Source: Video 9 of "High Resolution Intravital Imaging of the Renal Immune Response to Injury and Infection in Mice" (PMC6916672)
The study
The authors hold the exposed kidney of living, anaesthetised mice still with a gentle vacuum window and film immune cells in the superficial cortex by confocal microscopy, in unchallenged kidneys and after local injury or infection.

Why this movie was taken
It is the local infection experiment. Uropathogenic E. coli (UPEC) were microinfused into a single renal tubule of a CX3CR1+/CRE:Rosa-Tomato mouse. Colours are assigned: bacteria (GFP) magenta; CX3CR1-positive mononuclear phagocytes (tdTomato) green; neutrophils (injected anti-Ly6G antibody) cyan; dextran tracer infused with the bacteria, marking the injected tubule, blue. Single view, 3D projection of stacks 53.5 µm deep, one every 5 min, 20x objective. The caption gives 90 to 155 min post infection; the printed clock (h:min:s) reads 01:30:00 in the first usable frame and 02:25:00 in the last. Scale bar 50 µm. Text is overlaid on some frames.

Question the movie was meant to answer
How do the bacteria, the neutrophils and the mononuclear phagocytes each behave in and around the infused tubule over this period, if they change at all?

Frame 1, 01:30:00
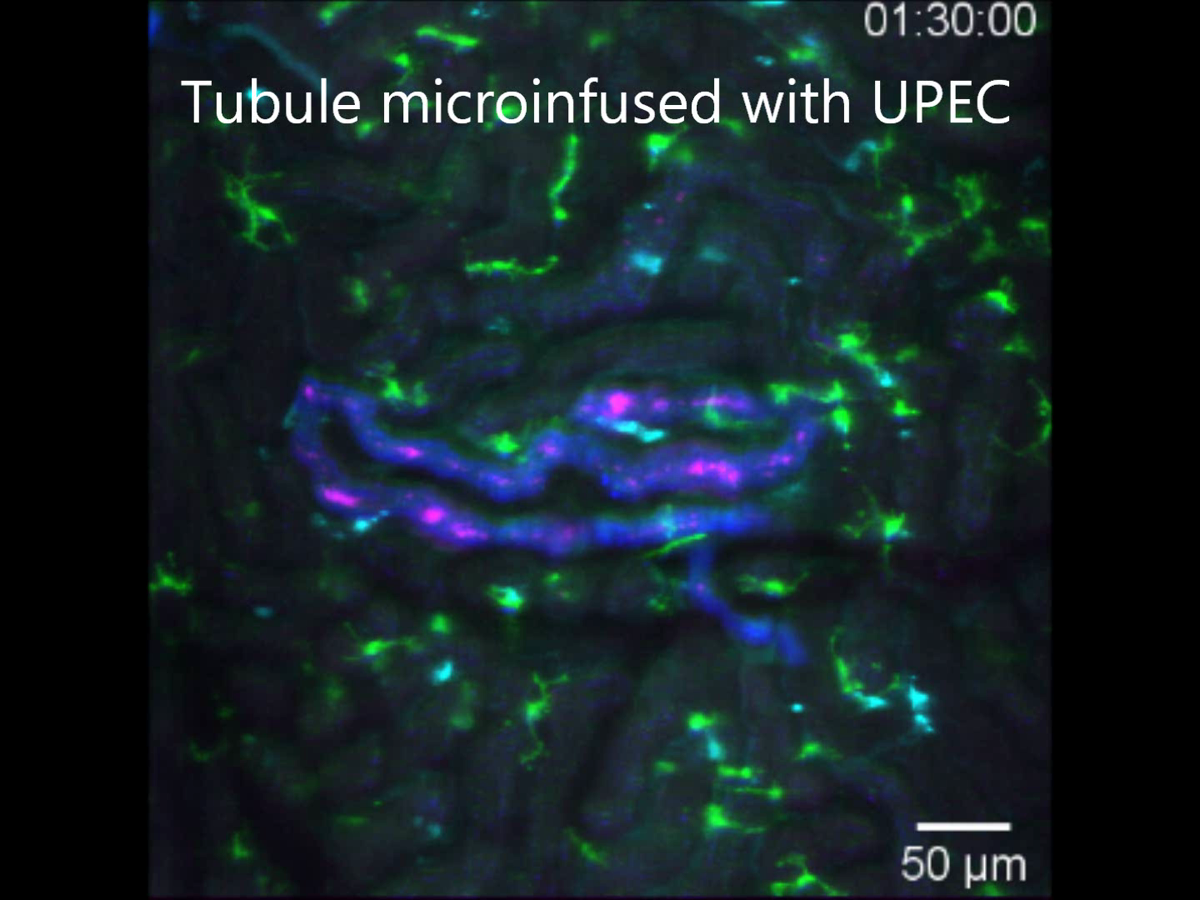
This is the superficial cortex of a living kidney, where a single nephron's tubule folds back and forth among uninfected neighbours. Filtrate normally flows through the lumen while the epithelium reclaims solutes, and peritubular capillaries run in the narrow interstitium outside. Resident mononuclear phagocytes occupy that interstitium and sample it with processes; neutrophils must arrive by blood and leave the capillaries. Infusing UPEC into one tubule asks whether an infection that starts on the luminal side, behind an epithelial barrier, can draw in either cell type.

At 90 min, UPEC are established but patchy: GFP forms several dense foci, with fainter specks between them, along the dextran-marked loops. Bacteria that persist against flow are probably attached to the epithelium; in other work UPEC adhesins bind tubular cells. Clustering could reflect local growth or trapping where flow has slowed, which one frame cannot separate. CX3CR1-positive cells are spread throughout the cortex, many still stellate, with no obvious ring around the infected loops. Neutrophils are few; some lie beside the loops, one elongated between two limbs, but others sit well away, some perhaps still in capillaries. Recruitment therefore looks early or limited. Overlap in this deep projection does not prove contact or entry into the tubule.

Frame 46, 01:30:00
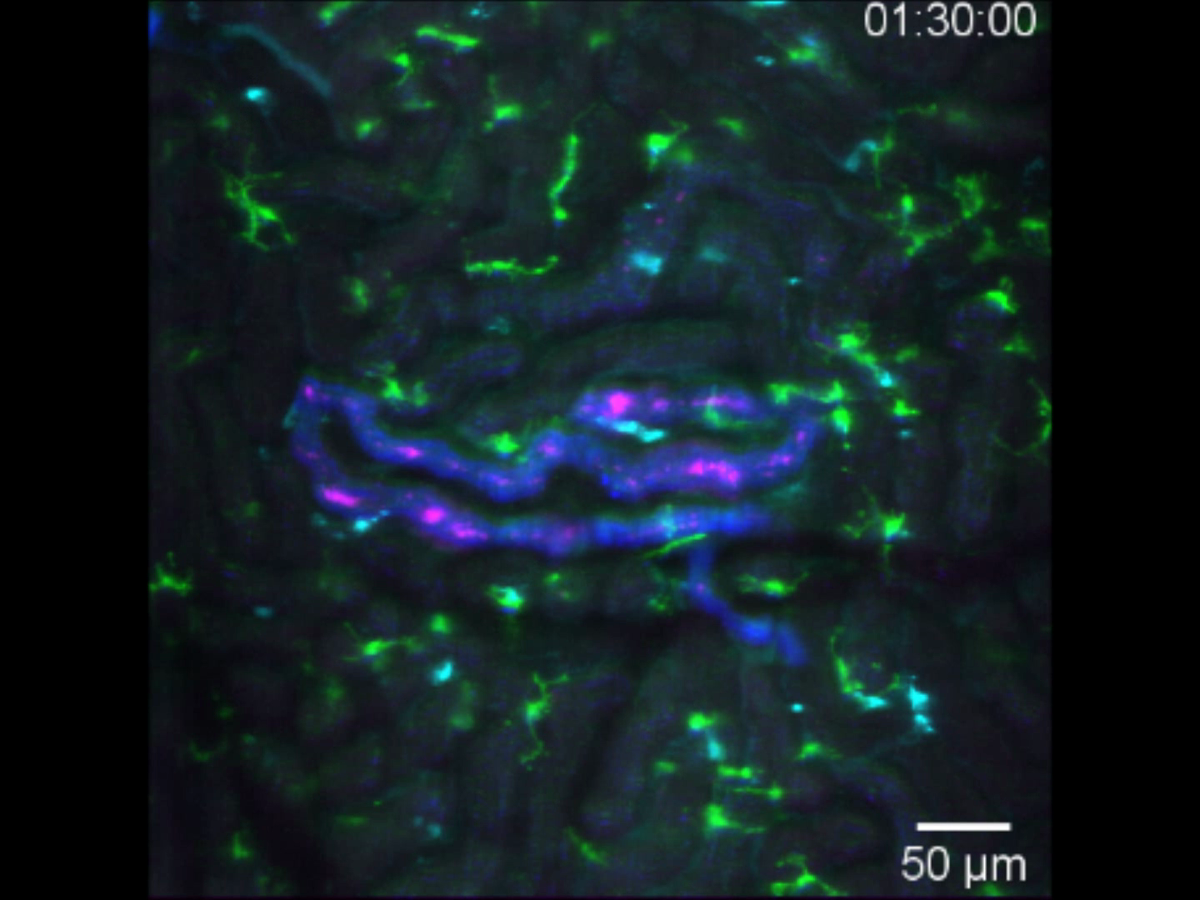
No biological time has passed: the clock still reads 01:30:00 and this is the same stack, so the unchanged bacteria and leukocytes cannot be taken as evidence that they are stationary.

With the title gone, the cortex farther from the infected loops shows more CX3CR1-positive cells, some with fine processes, and one compact neutrophil. This supports the earlier reading that mononuclear phagocytes are a tissue-wide network at this stage, not a population gathered at the infected tubule.

A much fainter dextran-bearing loop near the main infected loops also carries a few UPEC specks, with neutrophil signal over or beside it. It may be a deeper or more dilute stretch of the same nephron, which would mean that bacteria reach beyond the bright loops; weak spillover into a neighbouring tubule is also possible. This remains the baseline for judging recruitment.

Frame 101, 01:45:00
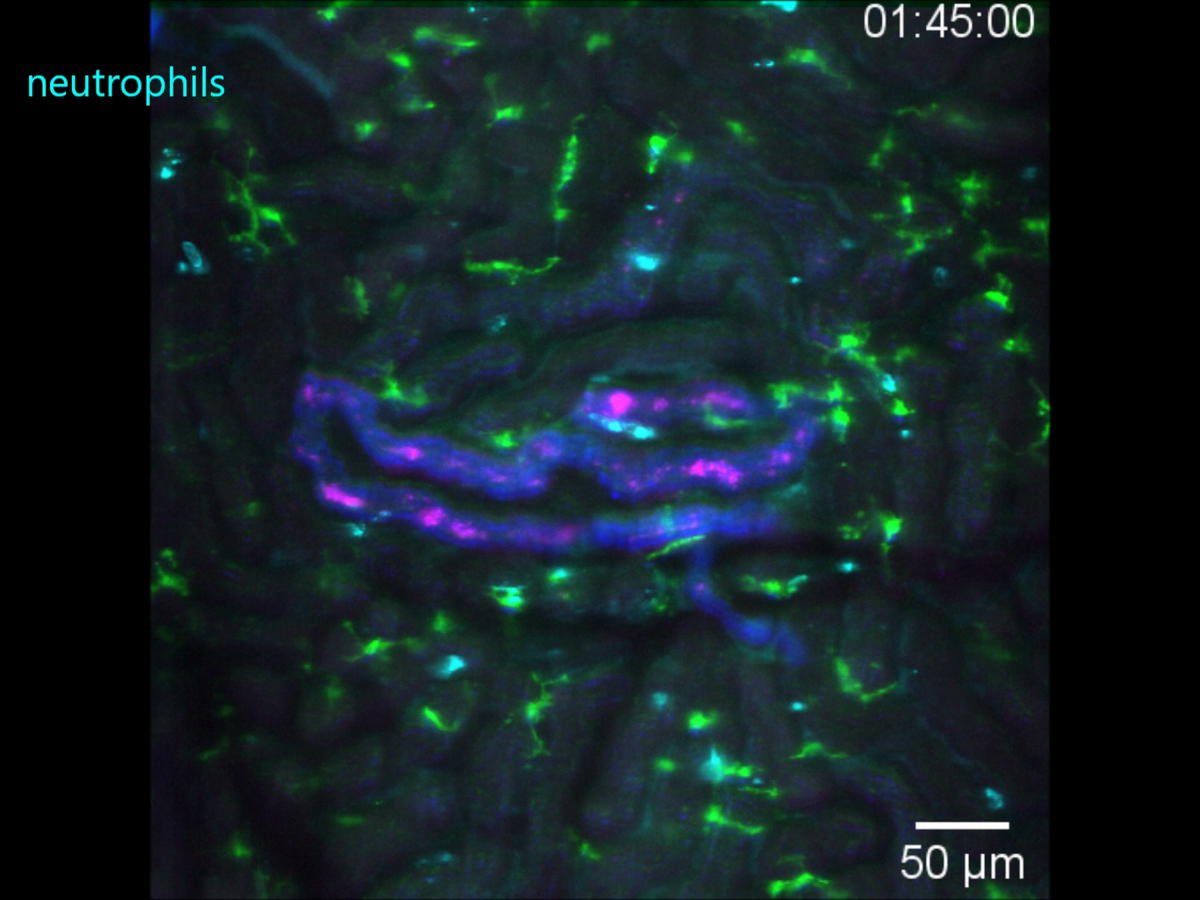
Neutrophils are the mobile arm here: over 15 min some patrol while others hold their place, and there is no clear net build-up at the infected tubule. The group beside a mononuclear phagocyte well away from the loops has left. Single neutrophils then appear nearer the dextran-marked side branch, perhaps the same cells on the move, though 5-min sampling cannot prove identity. One lay between two infected limbs at 01:35 and was gone by 01:40, and others are newly seen far from the infection, so much of this traffic could be capillary passage or crawling. The neutrophil signal below the brightest UPEC focus persists and changes shape, as if held locally, probably by adhesion or chemoattractants.

The main UPEC foci keep their positions, consistent with attachment or stalled flow, while the area of bright GFP grows by about a fifth, the first sign of growth in place. Faint GFP streaks now run along a sparsely colonised limb, possibly spread, or a small focal shift. Dextran dims by about a fifth in the side branch. CX3CR1-positive bodies stay put while some processes remodel, indicating local sampling without gathering; the one at the middle-limb kink starts to dim.

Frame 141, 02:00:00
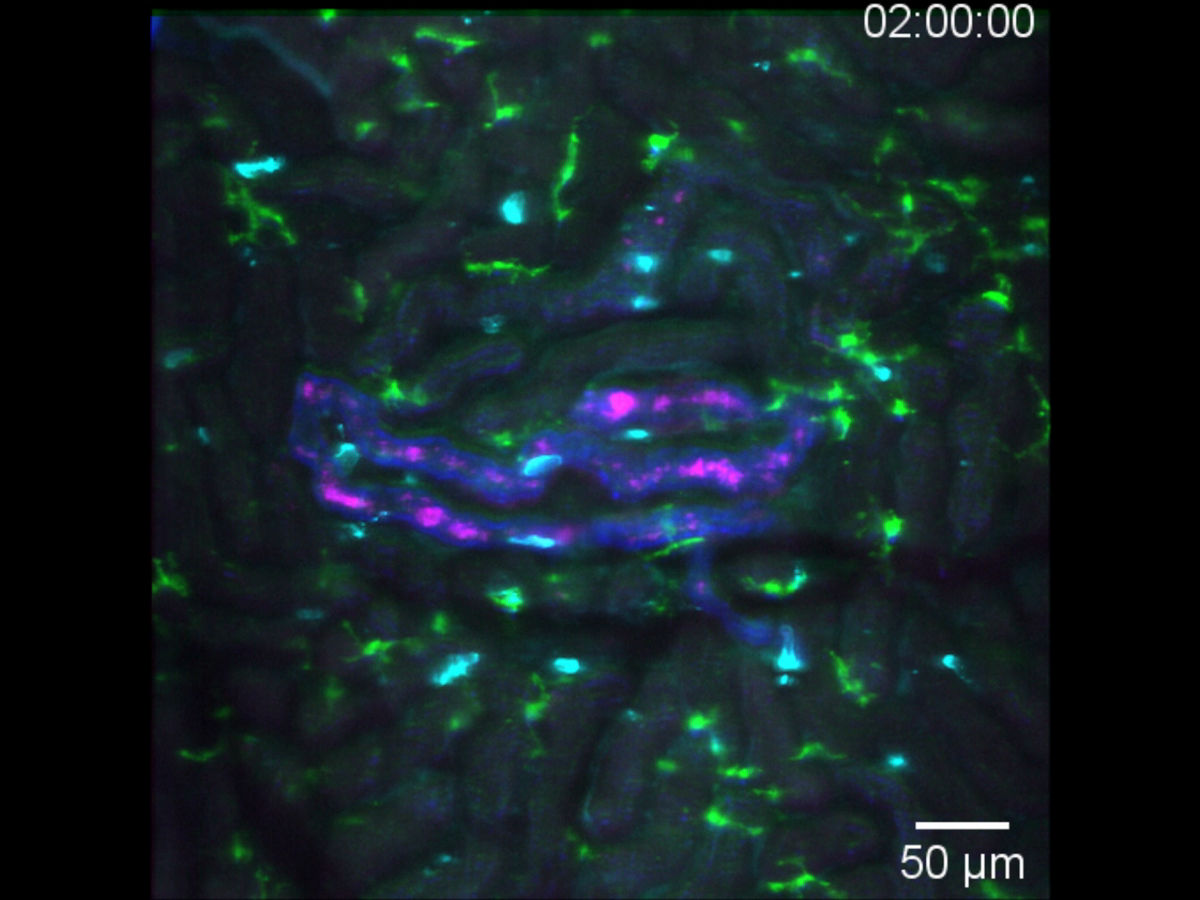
Neutrophils are becoming more numerous across this cortex, along the infected tubule but also well away from it. By 02:00 separate cells lie at the bend of the loop, along the middle limb and along the lower limb, where at 01:45 most of the signal sat below the brightest UPEC focus. That signal shrinks to less than half, leaving a small body between the limbs, so the hold there loosens. Ly6G-positive area within 20 µm of the loops rises by about half, but in distant cortex it doubles, so this is not yet selective recruitment. Elongated shapes suggest crawling along the tubule wall or in a capillary pressed against it; the projection cannot show entry into the lumen.

UPEC foci stay in place and thicken, their bright GFP area up by about another quarter, most simply by growth. The faint GFP streak does not extend. Dextran keeps dimming.

CX3CR1-positive bodies do not move, but two beside the infected limbs lose much of their tdTomato: the one at the middle-limb kink falls to about a third of its starting signal and one on the upper limb almost disappears, while distant cells change little. They may have died, rounded up or shifted in depth.

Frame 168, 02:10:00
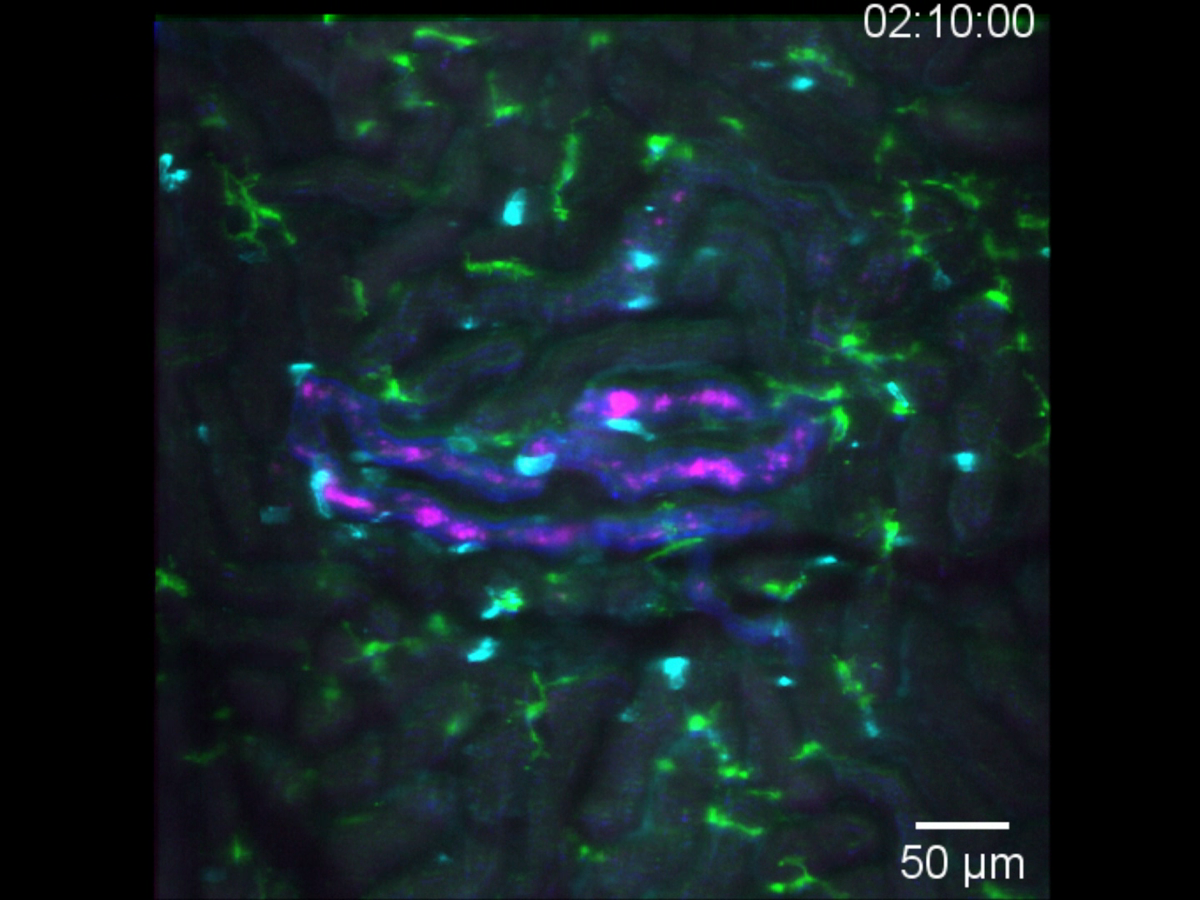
Neutrophils are now enriched at the infected tubule: over 10 min their area within 20 µm of the loops nearly doubles while that in distant cortex falls by about 40%. Many still visit and move on. At 02:05 several lie along the underside of the lower limb; by 02:10 most have gone, and another appears at the loop's upper corner. The outer bend, by contrast, gains a neutrophil overlapping the end of its UPEC focus at 02:05, and by 02:10 it stretches around the wall. The cleft along the middle limb is occupied, vacated, then occupied again; a cell about 28 µm away at 02:05 could be the same one, since that distance is within crawling range. Repeated use of one site suggests a capillary route or a local adhesive or chemoattractant cue. The signal below the brightest focus enlarges, and two bodies hold along the faint dextran-bearing loop. One also stays put in uninfected cortex, so stopping is not specific to infection.

The visits do not check the UPEC: bright GFP area rises by nearly another fifth in the same foci, so growth outpaces any killing. CX3CR1-positive bodies remain fixed, and a neutrophil appears beside one below the lower limb, though contact is unproven.

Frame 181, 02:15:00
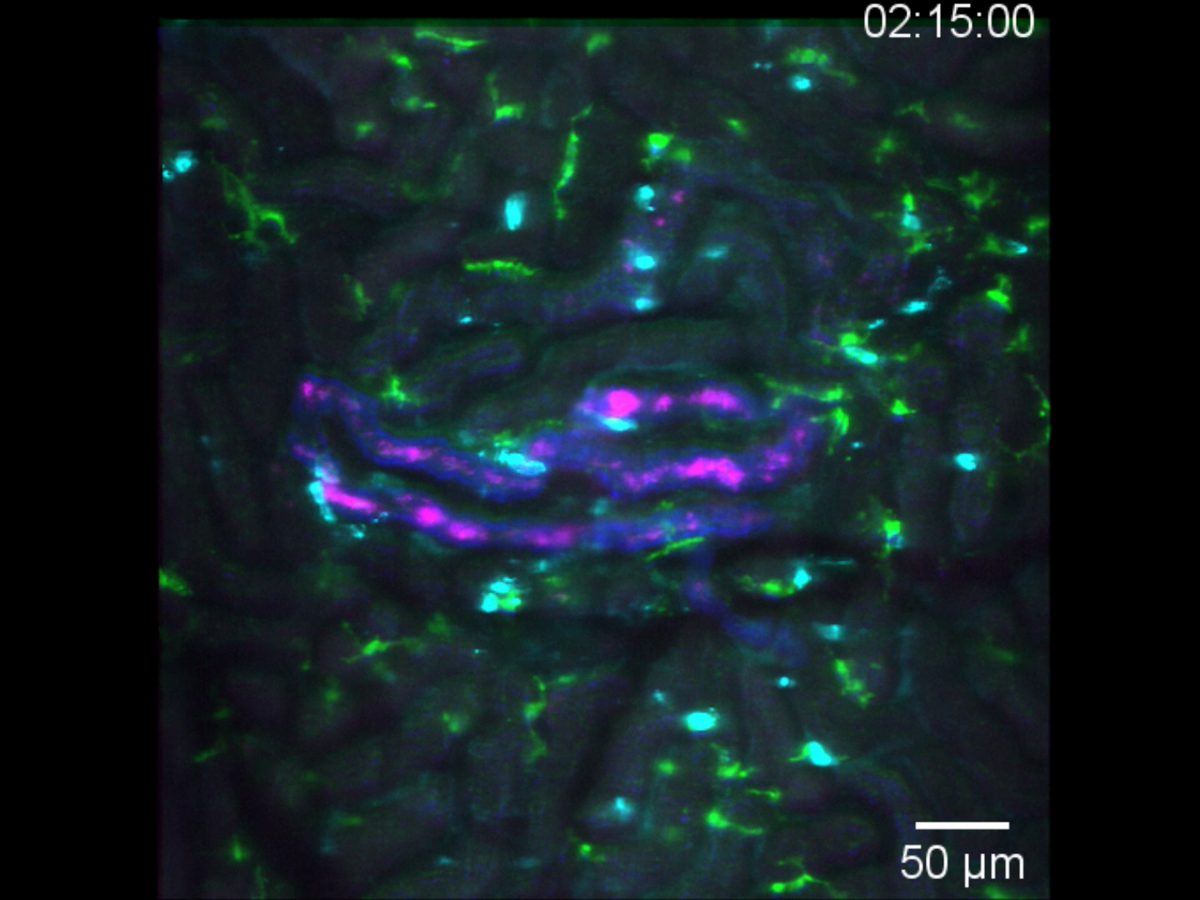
Neutrophils now appear beside more of the mononuclear phagocytes in the surrounding cortex, while their presence at the infected loops turns over with a gain of only about a tenth. Below the lower limb, a neutrophil disappears as Ly6G signal around a nearby phagocyte almost doubles, and another appears over a different phagocyte about 30 µm from a site just vacated. If these are the same cells, they moved at about 6 µm/min, plausible for crawling. Similar pairings appear beside several other phagocytes. Resident cells may provide adhesive or chemokine cues; in infected mouse bladder, resident macrophages attract neutrophils with CXCL1 [PMC4810136]. Both types share the narrow interstitium, however, and the projection stacks depths, so chance overlap remains possible.

At the tubule, the upper-corner visitor leaves and the neutrophil on the middle limb spreads into an irregular shape, probably crawling. The outer-bend signal holds, and a third Ly6G-positive body joins two along the faint dextran-bearing loop.

UPEC keep growing in place: bright GFP area rises by about 17% in 5 min, including at the bend beside the neutrophils. Phagocyte bodies do not converge on them.

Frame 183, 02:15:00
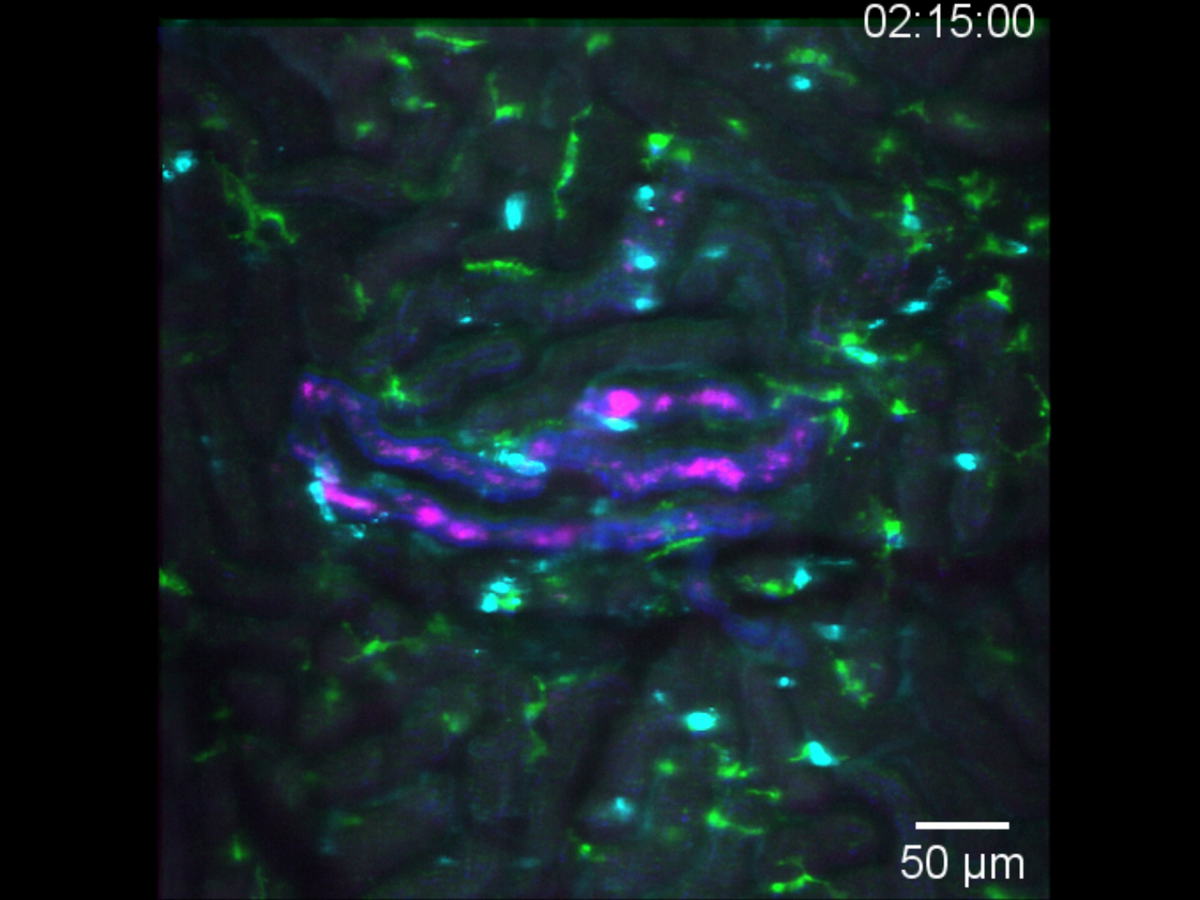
No biological time has passed: the clock still reads 02:15:00 and this is the same stack, so the unchanged neutrophils, phagocytes and UPEC foci do not show that neutrophils have arrested or that bacteria have stopped growing.

This moment does show how close the cell types lie. Below the lower limb, Ly6G signal forms several separate lobes pressed around a compact CX3CR1-positive body. This could be two or three neutrophils gathered at one phagocyte, a single irregular neutrophil, or perhaps Ly6G-labelled material held by the phagocyte; the projection cannot separate these. The lobes cover nearly 400 µm², far more than the small Ly6G patch this phagocyte carried at 90 min, which favours more than one neutrophil. Closeness in a single stack shows pairing but not how long it lasts. If the pairs are still there in later stacks, adhesion or local signalling becomes more likely; if they separate, passing encounters in the shared interstitium would be enough to explain them.

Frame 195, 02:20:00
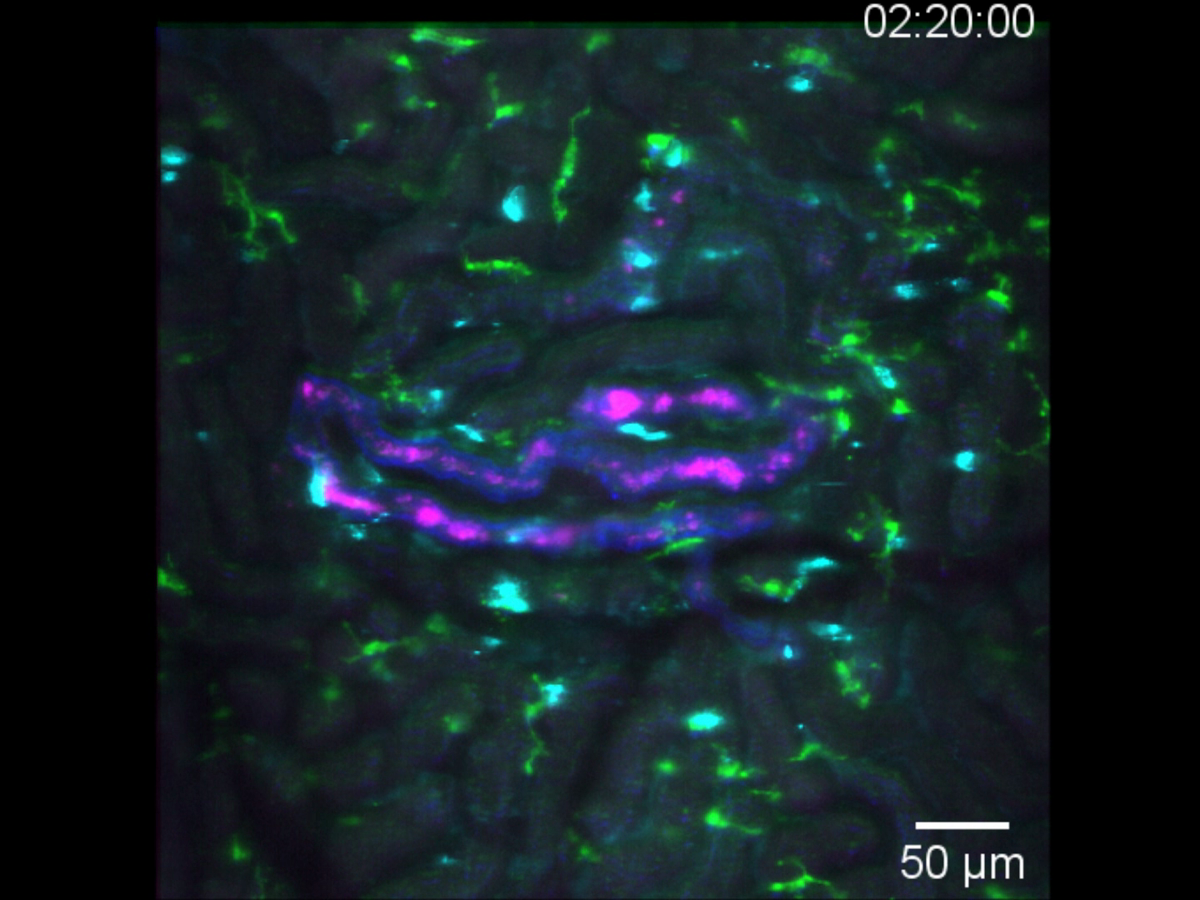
Neutrophils separate from some mononuclear phagocytes and stay with others, so the test set at 02:15 comes out mixed. In uninfected cortex the neutrophil covering one stellate phagocyte has gone, leaving its processes intact, and new pairs form elsewhere. One neutrophil about 65 µm from the tubule still overlies its partner, now as an elongated body. Below the lower limb the separate lobes have merged into one mass of similar area that largely hides the phagocyte, and the phagocyte itself loses about a third of its tdTomato and starts to break up. A second phagocyte above the middle limb fragments into specks in the same 5 min. These cells may be dying, perhaps drawing neutrophils to their debris, though a depth shift could contribute.

At the tubule, the middle limb empties while an elongated neutrophil appears about 28 µm away, within crawling range. The one beneath the brightest UPEC focus shifts about 15 µm along the cleft. Ly6G signal newly overlies the lower limb, but the projection cannot show entry into the lumen. The outer-bend cell and the group along the faint loop remain.

Bright GFP area rises by about another tenth, so UPEC are still growing rather than being cleared.

